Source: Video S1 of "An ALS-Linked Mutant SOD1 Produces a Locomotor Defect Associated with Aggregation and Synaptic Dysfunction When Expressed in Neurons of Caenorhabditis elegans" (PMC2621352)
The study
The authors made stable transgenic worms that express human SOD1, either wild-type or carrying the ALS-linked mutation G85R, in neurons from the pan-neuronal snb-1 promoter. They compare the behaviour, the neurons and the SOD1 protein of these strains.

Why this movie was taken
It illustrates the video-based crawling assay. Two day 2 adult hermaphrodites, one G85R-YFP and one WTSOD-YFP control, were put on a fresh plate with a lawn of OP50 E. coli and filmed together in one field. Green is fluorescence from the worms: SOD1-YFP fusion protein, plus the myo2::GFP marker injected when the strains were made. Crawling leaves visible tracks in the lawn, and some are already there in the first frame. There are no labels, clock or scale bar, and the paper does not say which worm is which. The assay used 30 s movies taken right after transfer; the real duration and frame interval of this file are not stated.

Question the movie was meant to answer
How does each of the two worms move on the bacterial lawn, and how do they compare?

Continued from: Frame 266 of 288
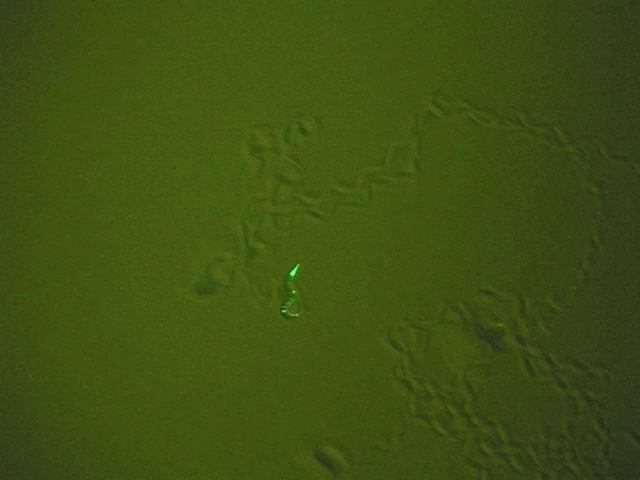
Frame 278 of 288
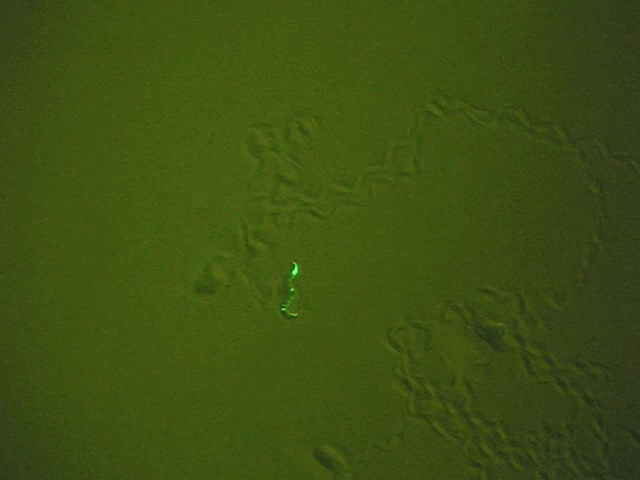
The remaining worm's head circuit switches muscle drive again as a pause ends. The head first holds the angle it had reached, then swings toward the body's long axis and starts to hook its tip to the opposite side, with most of the change late in the interval. The inner head muscles are probably shortening while the opposite side relaxes, so the stillness before the swing was a pause, not exhaustion of head movement. The whole field jolts briefly during the swing, so a response to vibration cannot be excluded as a contribution.

Once that jolt is allowed for, the mid-body and rear creep forward by only a few hundredths of a body length, and the tail by less. The tail lies almost straight behind the rear bend, and the faint curved edge beside it is probably the groove it left earlier. Head movement and travel resume together again, but at a small fraction of the speed its neighbour showed. Weak or slow drive from the motor circuit fits G85R, although weak muscle output could look the same.

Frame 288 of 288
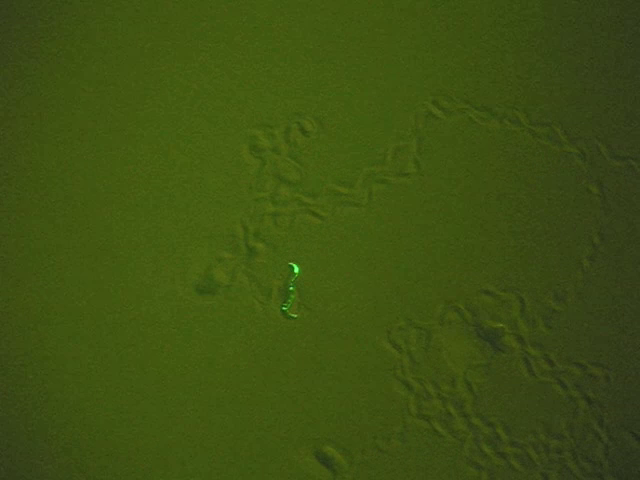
The remaining worm's head muscles deepen the bend begun in my last note while the body creeps after it. The bright head curls progressively until its nose points almost across the neck, so the inner head muscles are probably still shortening. The mid-body, rear and tail move forward by only about two hundredths of a body length. The faint edge beside the rear stays where it was as the body moves, which makes a groove much more likely than body.

Over the whole movie, one worm relayed bends into steady thrust and left the field, while this one crossed its own body, uncoiled and slid alternately forward and backward, gaining only about six-tenths of a body length along its curved path. It too passes bends tailward with little slip, so it is slow and unsteady in direction rather than paralysed or disconnected between head and body. Misfolded G85R acting in the motor circuit would explain this, so G85R is the likely genotype. Weak muscle output, a spell of turning and pausing on food, or injury during transfer could look similar, and a single pair cannot exclude them.

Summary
C. elegans crawls when motor neurons contract muscle on one side, relax the other and relay each bend tailward. Times are frame numbers, because real time is unknown. One worm kept this cycle running throughout. Its head repeatedly reversed its bend, its body slid through bends nearly fixed on the lawn, and its tail travelled about three body lengths by frame 178 at an almost constant rate. Its head left the field near frame 190 and its tail near 250. The other worm moved much less. It was tightly coiled at frame 1, with its bright head inside the loop and its tail as a short stalk. From about 42 to 97 it slid forward along its own coil: the head crossed the body and emerged (46–60), and the tail was drawn in. It then slid backward (about 101–136), forward (about 140–180), backward (185–205) and forward again (209–250), and ended extended with its head curling (288).

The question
The movie answers the behavioural question clearly and the genotype question only partly. One worm crawls forward in a regular wave with little slip and leaves the field. The other also slides through standing bends, with head, mid-body and tail in step, but at about a third of that rate in its longer forward bouts. It reverses at least twice and gains only about six-tenths of a body length along its path. It is slow and unsteady in direction rather than paralysed. The contrast fits G85R-YFP in the slow worm and WTSOD-YFP in the crawler. In later work, worms with pan-neuronal G85R moved more slowly than wild-type SOD1 controls (PMC3308959). In this study's swimming films the G85R larva coils repeatedly and the control does not. Still, neither crawling worm is labelled, and a single pair cannot exclude injury, a spell of turning or chance. Nothing here separates neuronal from muscle failure.

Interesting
1. The slow worm still relays bends. The sharp bend that holds its head at frame 1 holds its mid-body by 70 and its rear by 178, without moving on the lawn. Its head can also swing about as fast as its neighbour's (219–230). Its deficit may be a slow body rhythm or unstable forward drive. Worms lacking GABA transmission undulate slowly but still alternate (PMC7986531), so weak inhibition is one candidate. Confidence is high for the relay, low for the cause. Calcium imaging of forward and backward motor neurons, plus optogenetic muscle stimulation, would separate failed drive from weak muscle.

2. The head crosses the body completely (46–60) before the coil opens. This resembles the delta turn of wild-type worms (PMC5030097), so the first coil may be a normal turn performed slowly, or excessive bending caused by G85R. Confidence is high for the crossing, low for either cause. Counting such turns and their durations in many animals of each strain would test this.

3. The crawler runs beside an old furrow round its sharp corner and onward (about 16–153), never closely, then leaves it (178–214). The furrow may guide it mechanically or chemically, or the overlap may be chance. Confidence is low. Paths on smooth, imprinted and worm-conditioned lawns could be compared.

